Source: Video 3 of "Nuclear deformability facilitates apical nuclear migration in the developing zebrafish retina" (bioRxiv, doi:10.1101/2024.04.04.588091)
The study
The authors overexpress the nuclear envelope protein Lamin A in the retinal neuroepithelium of living, anaesthetised zebrafish embryos, in single cells or the whole tissue, by heat shock at 22-23 hpf, and test how it affects nuclei and their movements.

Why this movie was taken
Control cells were transplanted at blastula stage into control or Lamin A overexpressing hosts. Transplanted nuclei carry PCNA-GFP (grey), which forms foci in S phase; loss of the foci marks the start of G2. Host nuclei show H2B-RFP (cyan, control) or LMNA-mKate2 (magenta, Lamin A overexpression). A red dot marks the nucleus followed. Light-sheet maximum projections at 26-36 hpf, cell axis along y, 1 min per frame, scale bar 10 µm. The file opens with a title card for control into control and ends in a magenta-host clip (clock 56 min); the conditions appear to run one after the other, so the clock may restart.

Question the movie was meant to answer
How does a control nucleus move along the apicobasal axis before division in each host environment?

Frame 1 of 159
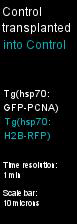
The zebrafish retinal neuroepithelium is a pseudostratified sheet of thin, elongated progenitors, each spanning from apical to basal surface, with nuclei packed at many depths. Because these cells divide at the apical surface, each nucleus must travel there before mitosis. Earlier work in this tissue showed that nuclei drift in G1 and S, largely passively and jostled by neighbours, then move rapidly and directionally to the apical side in G2. In the retina that push has been linked to formin-dependent actin assembling behind the nucleus, on its basal side.

A nucleus on this journey has to squeeze past others, so its neighbours' stiffness could matter as much as its own motor machinery. Lamin A generally stiffens nuclei, and early neuroepithelial cells typically contain little of it. The transplant separates the two influences: the followed nucleus stays control while only its surroundings change. PCNA-GFP times its cycle, since losing replication foci marks S-phase exit and the start of G2.

No cells are visible yet. The card announces control cells in a control host, whose nuclei carry H2B-RFP, sampled every minute. This clip should supply the baseline for ordinary G2 migration; the nucleus's starting depth and cycle phase are still unknown.

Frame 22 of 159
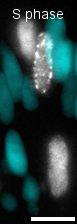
A donor nucleus is still copying its DNA: PCNA, the sliding clamp that holds polymerase on the template, has gathered into bright foci at replication sites, matching the "S phase" label. Many foci line the nuclear rim, with finer speckle inside. In other cells this peripheral pattern is typical of mid to late S phase, when late-replicating chromatin near the envelope is copied, so this nucleus is probably approaching G2. The donor nucleus further along the cell axis has smooth, diffuse PCNA, which fits G1 or G2; PCNA alone cannot separate them.

The nuclei are drawn out along the apicobasal axis, the replicating one about 13 by 4 µm, as expected in narrow, crowded cells. It lies against H2B-RFP host nuclei, neighbours that could push it or resist its passage. The dark gaps need not be empty, since cytoplasm is unlabelled. This is the first view of tissue, so no movement can be judged, and no tracking dot yet shows which donor nucleus will be followed.

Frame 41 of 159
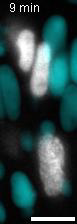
The replicating nucleus has finished S phase: its PCNA foci are already gone by 1 min, and the signal stays smooth through 9 min. As the last forks finish, PCNA unloads from DNA and spreads through the nucleoplasm, so this nucleus is now in G2. The clock probably starts at that transition, although how long after the S-phase view is not stated.

Between 3 and 9 min it advances about 2.5 µm toward the lone donor nucleus further along the cell axis, narrowing the gap between them. That averages roughly 0.4 µm/min, without a sprint. The host nucleus beside it shifts the same way and the donor nucleus behind it follows by about a third as much, so shared tissue motion or jostling could account for part of this. Actin-driven pushing may be starting, but actin is unlabelled and the apical side unmarked.

The lone donor nucleus looks broader and more mottled than before; fine PCNA texture could mean early S phase, though no distinct foci confirm it.

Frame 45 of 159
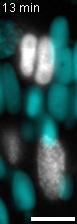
The G2 nucleus has reversed: from 9 to 13 min its centre retreats about 2 µm from the lone donor nucleus, undoing most of the earlier advance. Most of this comes in the last minute, and it also shortens from about 12 to 11 µm. Its PCNA remains smooth, so it is still in G2. I would now read the earlier advance as back-and-forth shifting rather than the start of directed migration. The retreat could instead be the first step of an apical push, if apical lies that way; sustained movement would decide.

Its neighbours do not simply drift with it. The other donor nucleus moves about 1 µm the opposite way, so the two end up side by side, while the adjacent host nucleus slides past by roughly 3.5 µm by 12 min. Another host nucleus becomes visible just beyond its retreating end, probably from a different depth. Such exchanges suggest that control nuclei here yield and rearrange readily, though stiffness is not measured. The lone donor nucleus keeps its fine PCNA speckle, still compatible with early S phase.

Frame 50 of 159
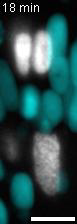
The G2 nucleus keeps travelling away from the lone donor nucleus: its centre moves about another 2 µm between 13 and 18 min, passing its position at S-phase exit. This shifts the balance toward directed migration, as expected if the apical surface lies that way, though the movement is still slow (about 0.4 µm/min) and uneven, quickest before 15 min and slipping back about half a micrometre at 16 min before resuming. The lone donor also slips back at 16 min, so that hitch probably includes shared tissue movement.

Drift alone does not explain the net gain. The other bright donor nucleus stays almost level, so the G2 nucleus draws even with it and slightly past, while a host nucleus alongside slides roughly 2 µm the opposite way. Control neighbours appear to be making room by exchanging places. The G2 nucleus also shortens to about 10 µm, perhaps as constraint eases or force builds behind it. PCNA stays smooth, with no mitotic rounding.

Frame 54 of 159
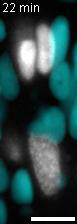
The G2 nucleus pushes its leading end forward without bringing its rear along. Between 18 and 22 min the tip moves about 1.5 µm further from the lone donor nucleus, mostly from 19 to 20 min, while the trailing end finishes where it began. It therefore stretches from about 10 to 11.5 µm and narrows slightly, and its centre gains less than 1 µm. A soft control nucleus would probably deform this way when squeezing through a gap, though lateral compression by neighbours could do the same. The smooth PCNA still fits G2.

The neighbours shift the opposite way: the other bright donor drops back about 1 µm, mostly in the last minute, and a host nucleus between the donors slides roughly 3 µm until it overlaps the lone donor's near end. The brighter host nucleus beside it fades, probably by leaving the imaged depth. This counterflow suggests the crowded tissue is exchanging positions, but sustained, rapid apical migration has not yet appeared.

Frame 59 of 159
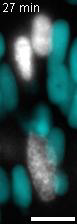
The G2 nucleus now brings its rear forward, completing the stretch begun before 22 min. From 22 to 24 min its trailing end advances nearly 4 µm and its leading end about 1.5 µm, so the centre moves roughly 1.3 µm/min, its fastest stretch so far. A hitch at 25 min is shared with the donor beside it, so is probably tissue movement; it then resumes more slowly.

Its companion donor ends almost level and the adjoining host nucleus shifts slightly the opposite way, so drift cannot explain this gain. Push from behind, as by the basal actin described earlier in this tissue, would fit, as would elastic recoil once a tight spot is passed. It shortens from 11.5 to about 9.5 µm and broadens, but PCNA remains confined to the nucleus, with no sign of mitosis.

Further back, a host nucleus slides about 5 µm alongside the lone donor, whose PCNA grows more granular, strengthening the case for S phase.

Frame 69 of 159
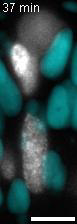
The G2 nucleus has entered mitosis. It had been near its final depth since 24 min and still had a sharp outline at 28 min; by 29 min PCNA spreads, dimmed, through the whole cell, as expected when the nuclear envelope breaks down. The cell then rounds, widening from about 7-8 µm at 29 min to 9-10 µm by 34-37 min, probably through cortical contraction and osmotic swelling. Since these cells divide apically, its position marks the apical side; the 3-9 min advance was therefore a basalward excursion. G2 lasted about 28 min, with mostly slow, uneven apical progress, one burst and a wait of 4-5 min at the apical side.

At 29-32 min a thin strand, likely its basal process, runs between neighbours and then fades, perhaps as cytoplasm drains into the soma. Adjacent nuclei yield: the bright donor shifts basally, tapering and dimming at its basal end (possibly an overlapping nucleus), and a host nucleus sinks about 5 µm. Rounding could push them aside. The granular, S-phase-like donor instead moves apically about 3 µm and lengthens.

No division is visible by 37 min; donor chromosomes are unlabelled, so mitotic stage is uncertain.

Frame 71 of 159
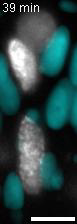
The mitotic cell stays rounded at the apical side, about 10 minutes after its nuclear envelope broke down, with PCNA still diffuse through the cell and no furrow or daughter cells visible. It measures roughly 9-10 µm across, so rounding has levelled off. It is probably still aligning or checking its chromosomes, but these are unlabelled.

The bright donor beside it shifts about 1 µm apically, against its earlier basal retreat, which suggests that rounding pushed it aside only temporarily. Its bright portion now reaches nearly to the basal tip, while a dimmer strip lies along the flank facing the mitotic cell. This strengthens the idea that two donor nuclei overlap in projection and slide past each other, rather than one nucleus losing PCNA basally. Its patchy signal is too bright to phase reliably.

The granular, S-phase-like donor pauses after its apical move, still mottled, while a host nucleus basal to it shifts about 1 µm apically. The surrounding nuclei therefore keep making small, uncoordinated shifts.

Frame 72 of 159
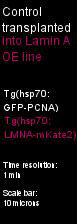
The control clip ends with the donor cell still in mitosis at the apical side at 39 min, so its G2 nucleus completed the apical journey, but no division was seen. This single baseline nucleus took about 28 min from S-phase exit to envelope breakdown, with an early basal excursion, mostly slow apical progress and one burst of about 1.3 µm/min that brought it to the apical side by 24 min, while host nuclei slid past it.

The card now introduces the test: a control donor among host nuclei overexpressing LMNA-mKate2. The donor keeps its own lamina and motor machinery, so a change in its migration would point to its surroundings. If extra Lamin A stiffens the neighbours, they should deform and exchange places less readily, probably delaying the donor, reversing it more often or squeezing it more strongly. However, Lamin A can also alter chromatin and nuclear packing, so slower movement would not by itself prove a stiffness effect. No tissue is visible yet.

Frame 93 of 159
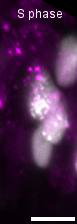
Control donor nuclei in the Lamin A-overexpressing host are still copying DNA, matching the "S phase" label. One carries a few large, separate PCNA foci, a pattern that in other cells is typical of late S phase, so it is probably the closest to G2. Its neighbour holds a dense, bright cluster of foci, probably an earlier stage, though overlap and brightness blur the pattern. The two smooth donor nuclei could be in G1 or G2. No dot yet shows which will be followed.

The donors remain elongated and press together, partly overlapping in projection, so they are one another's neighbours as well as the host's. LMNA-mKate2 appears as haze and bright clumps, perhaps lamin aggregates or debris, rather than clear nuclear rims. Its overlap with donor nuclei probably comes from host nuclei at other depths. Host nuclear shape and stiffness therefore cannot be judged, and this first tissue view gives no movement to compare with the control.

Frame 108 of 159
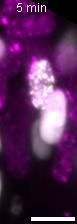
The donor nucleus with a few large foci has finished S phase: those foci are gone by 1 min, and PCNA stays smooth through 5 min. This supports the late-S reading and places it in early G2, making it the likely migrating nucleus.

It has not begun to travel. From 1 to 5 min its lower end stays almost level and its length remains about 12 µm. Other donors sit roughly 2-3 µm from where they were in the S-phase view, but how long separates that view from 1 min is not given, and they then settle too. The control also lacked directed apical movement this early, so stiffer surroundings need not explain the pause.

The adjacent donor is still replicating, now with bold foci throughout an 11 µm nucleus. This suggests progress through S phase, though focus and overlap may have hidden foci earlier. LMNA-mKate2 host nuclei beside the donors are now discernible as mottled ovals, but their resistance cannot be judged. The apical direction remains unestablished here.

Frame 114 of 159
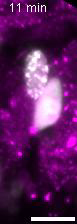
The G2 nucleus shows little directed progress and is instead being reshaped by its surroundings. From 5 to 9 min it and the replicating donor shift the same way by about 1-2 µm, along with surrounding tissue, so most of this is shared drift. From 9 to 11 min the replicating donor holds level while the G2 nucleus moves another 1-2 µm alongside it, its trailing end gaining more, so it shortens slightly.

By 11 min that trailing end has changed from a rounded tip to a slanted face with a pointed corner. The face lies against a mottled LMNA-mKate2 host nucleus that came into view at 8-10 min, so a soft control nucleus is probably yielding to its neighbour, although overlap in depth could mimic contact. Uneven cytoskeletal force could also shape it.

PCNA stays smooth here, while the other donor keeps its replication foci. A faint donor beside them fades by 7 min, probably leaving the imaged depth. The apical side remains unestablished, so this shift could be forward or backward.

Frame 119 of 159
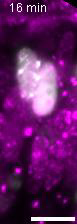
The G2 nucleus is now travelling on its own, continuing the direction it took from 9 to 11 min. Between 11 and 16 min both its ends move about 3-4 µm past the replicating donor. That neighbour and a bright LMNA-mKate2 clump behind stay nearly level along the cell axis, so drift cannot explain it. The average is roughly 0.7 µm/min, but progress comes in steps: about 1 µm around 13 min, near-arrest until 15 min, then almost 2 µm in a minute.

The pointed trailing corner rounds off by 13 min, so the deformation was reversible, and the mottled host nucleus behind does not follow. Step-and-pause movement would fit intermittent actin pushing or force building until neighbours yield; stiff host nuclei could exaggerate it, but the control was also uneven. This direction is probably apical, though mitosis has not confirmed it.

The replicating donor retains foci, now fewer and patchier, perhaps from progress through S phase or changing focus.

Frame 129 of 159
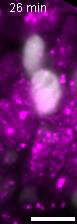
The G2 nucleus loses ground instead of continuing. From 16 to 20 min its centre slips back about 2 µm, away from the presumed apical side, and its basal end tapers to a point around 18-19 min. It recovers about 1.5 µm by 22 min, then stays nearly level to 26 min. Meanwhile its surroundings, including an LMNA-mKate2 clump and a mottled host nucleus behind it, shift about 2-3 µm in the presumed apical direction. Relative to its neighbours it therefore gives back most of the 11-16 min advance. The crowd could be holding it back as it moves past, or the nucleus's own drive may have paused.

The nucleus is also compressed lengthwise, from about 13 to 10 µm, and broadens. Its leading end is slanted at 21 min, notched at 24 min and round again by 26 min, so it is still deforming reversibly, perhaps against the donor ahead. Its smooth, confined PCNA shows no mitotic entry yet.

The replicating donor finishes S phase: its foci dwindle to two by 21 min, are barely visible at 24 min and are gone by 25-26 min, supporting the earlier reading of progress through S phase. It meanwhile moves roughly 3-4 µm in the presumed apical direction, largely with the drifting tissue, leaving the two nuclei nearly end to end with this donor ahead.

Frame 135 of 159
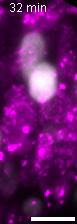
The G2 nucleus, the broader of the pair, breaks out of its stall and heads again in the presumed apical direction, toward the donor that has just left S phase. It stays nearly level until 29 min. Its leading end, facing that donor, narrows to a slanted shoulder at 30 min, and by 32 min its rear has been drawn in by about 2.5 µm, leaving a blunt point. It shortens from about 10.5 to 9 µm.

Drift does not explain this: the other donor barely shifts, nearby LMNA-mKate2 clumps stay level or move the other way, and a faint donor further back also moves the other way, by almost 3 µm. At about 1.3 µm/min, this matches the control's burst. The rear moving up while the leading end is squeezed would fit a push from behind, such as basal actin, against the donor ahead, though actin is unlabelled and recoil from earlier compression is possible.

The nucleus brightens sharply, too fast for new PCNA synthesis, so overlap, focus or compaction is more likely. Its edge remains defined, with no clear envelope breakdown, and mitosis has yet to confirm the axis.

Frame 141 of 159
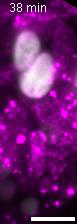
The G2 nucleus is still in G2 at 38 min, well past the roughly 28 min the control took to reach mitosis. It goes on toward the presumed apical side, but haltingly. From 32 to 34 min it stretches in place, its leading end advancing almost 2 µm while its rear nearly holds. It slips back about 1 µm at 35 min, without the other donor following, then creeps forward again. Its centre gains only about 1.2 µm in all, so the fast restart did not become a sustained run.

The two donors now lie obliquely side by side with a clear seam, so the G2 nucleus is probably wedging past its companion, which lies ahead of it. It lengthens from about 9 to 11 µm, and its blunt basal point rounds off, another reversible deformation. A nearby LMNA-mKate2 clump slides about 2 µm the opposite way while others stay level, so uniform drift is not the cause.

This fits hindered migration in a Lamin A-rich host, but the obstacle nearest its path is another control nucleus, it is one example, and stiffness is unmeasured. Both nuclei keep PCNA confined; the other donor's brightening probably reflects focus. The apical side remains unconfirmed.

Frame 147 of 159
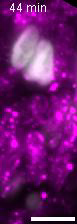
The G2 nucleus wedges its tip between its companion and the host tissue, stalls, then makes its fastest sustained advance since restarting. At 39 min its leading end pushes almost 2 µm ahead and tapers, leaving a pear shape about 12 µm long, and the whole nucleus then slips back slightly until 41 min. From 41 to 44 min its centre gains almost 3 µm, roughly 1 µm/min, bringing it nearly level with its companion. The last minute is mostly rear advance, shortening it to about 10 µm.

The companion and a mottled LMNA-mKate2 host nucleus behind hold nearly level, so drift cannot explain this. The sequence fits a soft nucleus squeezing its front through a gap before its bulk follows. The rear is now flat and uneven against a widening dark zone, where basal actin could be pushing, though actin is unlabelled.

This sustained movement strengthens the reading that this direction is apical. At 44 min its PCNA remains nuclear, with no envelope breakdown, so mitosis is late relative to the control. The companion, past S phase since about 25 min, is also in G2.

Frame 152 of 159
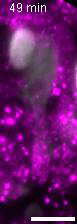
The G2 nucleus enters mitosis. It makes no net advance from 44 to 48 min, and the brief backward dip at 45 min is shared with its companion and host tissue, so is probably tissue movement. At 48 min its PCNA dims while the outline persists, perhaps because the envelope is beginning to leak. By 49 min the outline is gone and faint PCNA fills a still-elongated cell, with a process tapering away from its companion, as expected after envelope breakdown. That process is probably basal.

Mitosis here confirms the presumed axis: the 11-16 min advance was apical, 16-29 min was a slip and stall, and the movement from 30 min completed the same journey. G2 lasted about 48 min, against about 28 min in the control. After the stall it needed about 15 min to reach the apical side and entered mitosis within about 4-5 min of arriving, much as the control did, so most of its extra time was spent getting there. This fits Lamin A-rich neighbours hindering a control nucleus, but stiffness is unmeasured and the companion also lay ahead of it. Its smooth PCNA and the companion's foci kept the two distinguishable while they overlapped earlier. The remaining donor keeps its nuclear PCNA and holds nearly level.

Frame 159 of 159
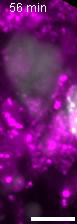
The second donor also enters mitosis: its compact nuclear PCNA, still bounded at 50 min, spreads through its cell by 51 min as the envelope breaks down. The two mitotic donors now lie side by side near the apical surface. Together they broaden from about 12 to 13 µm while the slender basal stem shortens or fades, as expected if both are rounding. Host nuclei at their basal side shift apically by about 2 µm, probably filling space they vacate. A donor with bright PCNA foci, probably in S phase, enters view beside them.

This second donor left S phase at about 25 min, so its G2 lasted about 26 min, close to the control's 28 min and far from its neighbour's 48 min. Lamin A-rich surroundings therefore did not delay both donors equally. The second donor finished S phase already ahead of its neighbour and needed only a short apical shift, so a Lamin A-rich crowd may cost time mainly to nuclei with further to travel; local crowding or ordinary variation could also contribute. Neither clip shows division, and single examples cannot establish a stiffness effect.

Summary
Retinal progenitors span a crowded epithelium, and their nuclei must reach the apical surface before mitosis. Loss of PCNA foci times G2, while neighbours can obstruct or jostle the moving nucleus.

In the control host, one donor nucleus had left S phase by 1 min and shifted about 2.5 µm basally until 9 min. It then progressed apically in uneven steps as host nuclei slid past, with a burst of about 1.3 µm/min at 22-24 min that brought it to the apical side. Its envelope broke down between 28 and 29 min and the cell rounded, still undivided at 39 min.

In the Lamin A-overexpressing host, a donor nucleus had left S phase by 1 min and advanced apically by 3-4 µm at 11-16 min. It then slipped basally and stalled until 29 min while the tissue around it shifted apically, giving back most of that gain relative to its neighbours. From 30 min it moved apically again, haltingly, deforming reversibly and wedging past another donor, reached the apical side at about 44 min and entered mitosis at 48-49 min. The adjacent donor, which lay ahead of it, left S phase at about 25 min and entered mitosis at 50-51 min. Both cells were rounding near the apical side at 56 min.

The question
The movie answers this for one nucleus per host. In the control host, the nucleus made a small basal excursion, then stepwise apical progress with one burst, and reached mitosis about 28 min after S phase (frames 33-61). In the Lamin A-rich host, the followed nucleus advanced, lost ground, stalled and then restarted, with a G2 of about 48 min (frames 104-152). Once moving steadily, each took about 12-15 min to arrive, within the 5-30 min reported for persistent apical G2 movements in this tissue (PMC2791877), so the extra time lay mainly in the setback and stall. This fits hindrance by the surroundings. However, the neighbouring donor's G2 was control-like at about 26 min, after a shorter journey, and the nearest obstacle was itself a control nucleus. No tracking dot is visible, although the tracks can be followed minute by minute. One example per host cannot establish a difference or its mechanical cause.

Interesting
1. The two donors in the Lamin A-rich host left S phase about 24 min apart but entered mitosis within about 2 min. Mitotic entry might need both elapsed G2 time and apical arrival, or be coordinated locally, or this is coincidence. Confidence in the timing is good, in any coupling low. Test: compare G2 lengths and arrival times in many neighbouring and distant pairs, using a CDK1 activity sensor.

2. The followed nucleus in the Lamin A-rich host lost its first apical gain while host nuclei and the other donor moved apically around it (16-26 min). A crowd that moves together may hold back a nucleus that must pass through it, whereas host nuclei in the control slid past individually. Confidence in the relative motion is moderate, in the cause low. Test: track all host nuclei in 3D, subtract tissue drift, and image basal actin to see whether the push stops or is resisted.

3. Nuclei in both hosts advanced front first, then brought up the rear (control 18-24 min; Lamin A-rich host 39-44 min). This suggests squeezing through gaps followed by push or recoil. Confidence in the shape changes is moderate, in the mechanism low. Test: segment nuclei in 3D with labelled membranes and basal actin, and laser-cut the actin during stretching.

